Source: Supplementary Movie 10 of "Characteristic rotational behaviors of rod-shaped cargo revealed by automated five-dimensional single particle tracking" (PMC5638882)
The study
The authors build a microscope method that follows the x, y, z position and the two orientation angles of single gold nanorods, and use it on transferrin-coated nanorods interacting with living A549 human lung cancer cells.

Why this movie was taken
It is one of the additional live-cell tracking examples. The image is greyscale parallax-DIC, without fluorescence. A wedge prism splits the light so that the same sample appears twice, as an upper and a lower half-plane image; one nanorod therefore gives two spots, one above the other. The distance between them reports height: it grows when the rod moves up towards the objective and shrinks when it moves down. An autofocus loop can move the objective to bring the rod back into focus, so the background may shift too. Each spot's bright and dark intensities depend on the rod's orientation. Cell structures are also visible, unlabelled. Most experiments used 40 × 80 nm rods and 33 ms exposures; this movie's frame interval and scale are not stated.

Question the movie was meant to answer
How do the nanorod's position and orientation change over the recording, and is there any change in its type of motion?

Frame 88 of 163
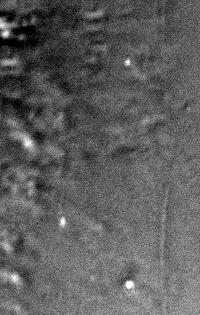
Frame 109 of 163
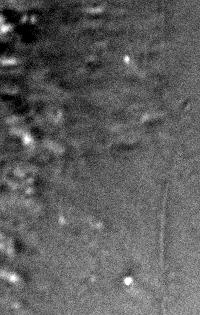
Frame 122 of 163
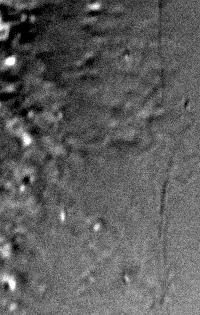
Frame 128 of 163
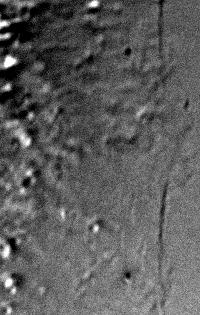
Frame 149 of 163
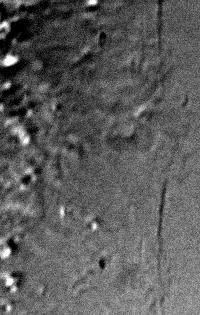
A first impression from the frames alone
The rod's orientation loosens before its position does. Seen: after a long restrained stretch, the rod makes large contrast changes at frames 113-115. From 122 to 131 it reorients almost every frame while staying at its site, and only then travels. The background is nearly steady from frame 124, so refocusing alone cannot explain the later turns. Inference: the rotational restraint is lost before the positional one. This could be scission into a roomier vesicle followed by motor capture, or stepwise loss of receptor bonds leaving one pivot. The delay between the two might measure the time from scission to motor engagement, but this is one rod with an unstated frame interval. The authors already infer scission from similar behaviour in a companion movie.

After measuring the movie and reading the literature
One gold rod tumbles before it runs sideways
In one of two departures of a single gold nanorod in a lung cancer cell, tumbling began about one second before a fast sideways run, an order the source paper already reports for another rod; whether the rod was truly still in that second could not be settled.

The decisive tests of cause cannot be run: nothing in these movies labels scission or motors. What can be tested is order, and the count is small: tumbling clearly precedes the sideways run in one of this rod's two departures.

In that departure a transferrin-coated nanorod, quiet for several seconds in thin cytoplasm, changes abruptly in both half-images between frames 121 and 122 and keeps reversing polarity. Fast sideways movement begins only at 131-132, when steps jump from at most 2.8 px to 8.2 px. Matching contrast events to Supplementary Fig. 11C gives 0.1 s per frame, so the lag is about one second. Focus does not explain it: the background is steady from about frame 124, and fixed rods in Movie 1 never change polarity through focus.

Several measurements go against the wider claim. The second departure shows movement with or just before the flip, and an earlier tumbling bout at 53-62 led nowhere. The changes at 113-115 affect only the upper spot, occurred before at 101-103, and end in a focus jump. Stillness is unproven: the rod shifts about 3 px during 124-131, but tumbling at 53-62 gave 2.8 px too. A possible height change at 117-121 precedes the tumbling, yet 3 of 94 earlier windows are as large and only one spot moves.

Elsewhere, Movie 5 repeats the order. Movie 8 is inconclusive and Movie 12 shows no clear order. So 1 of 3 movies examined for it repeats it.

The idea is already the authors'. For Movie 5 they write that rotation was suddenly restored and translation followed 6.2 s later, read as scission. For this rod the legend ends the quiet period at about 83.9 s (frame 123) and calls 83.9-85.4 s transport; the pixels show that interval is mostly tumbling, then a run of three to four frames, then a stop. Only that timing is new, for one rod.

Release from a restraint followed by later track capture remains the best reading (0.5). A vesicle already inside and pausing with rotation is a strong rival: the paper places endocytosis before frame 123 and describes such pauses, and rotation before resumed movement is reported for endosomes in PMC11304332. Reading the lag as a scission-to-motor clock is untested.

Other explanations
1. Already-internal vesicle, tumbling in a pause or tug-of-war before a run. For: the paper puts CME at 76.7-83.9 s, before frame 123, and describes 'paused with rotation' then directional transport in Supplementary Fig. 13 and track searching in Fig. 4; the second departure looks like an ordinary pause and run. Against: about 6 s of preceding quiet. Likelihood 0.35.
2. Loss of receptor bonds leaving one pivot, no scission. For: rotation with small displacement. Against: long inward travel soon after. 0.1.
3. Focus artefact. For: focus steps at 115-116 and 120-124 contaminate 113-116 and 122-123. Against: flips continue to 136 with steady background; Movie 1 never flips. 0.03 for the main event.
4. The order is not truly rotation-first in 3D (height shift at 117-121 or creep at 124-131). For: a check. Against: 3 of 94 null windows as large, only one spot moves, creep matches centroid error. 0.3. This overlaps rivals 1-2.
5. Chance timing of one tumbling bout. For: 1 of 2 departures, 1 of 3 bouts without departure. 0.2, overlapping.

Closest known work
Nearest: PMC5638882 (source, opened): same order in Movie 5, scission inferred. Differs only in delay (6.2 s there, about 1 s here) and in not separating tumbling from running in Movie 10.
PMC11304332 (opened; only an abstract passage returned): angular displacements of endosomes in pause and run, with patterned rotation 'prior to resuming movement'; internal endosomes, not release.
PMC12937800 (opened, passages): vesicle pauses are motor-driven; no rotation.
PMC9841004, PMC9767927 (not opened, abstracts only): 6D tracking of anisotropic particles; kinesin-coated nanorods rotating in vitro.
Left as new: only the finer timing for this one departure.

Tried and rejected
First tracker lost the lower spot after 132; replaced by a joint tracker. Patch-wise drift correction disagreed in y during refocus; only 125-131 used with the reference particle. First Movie 5 tracker jumped to the fixed neighbour; redone with a mask. My earlier claims that height moved first and that the rod certainly crept were weakened after null windows and the 53-62 tumbling control. Movies 8 and 12 were tracked to look for the order and did not support it clearly.

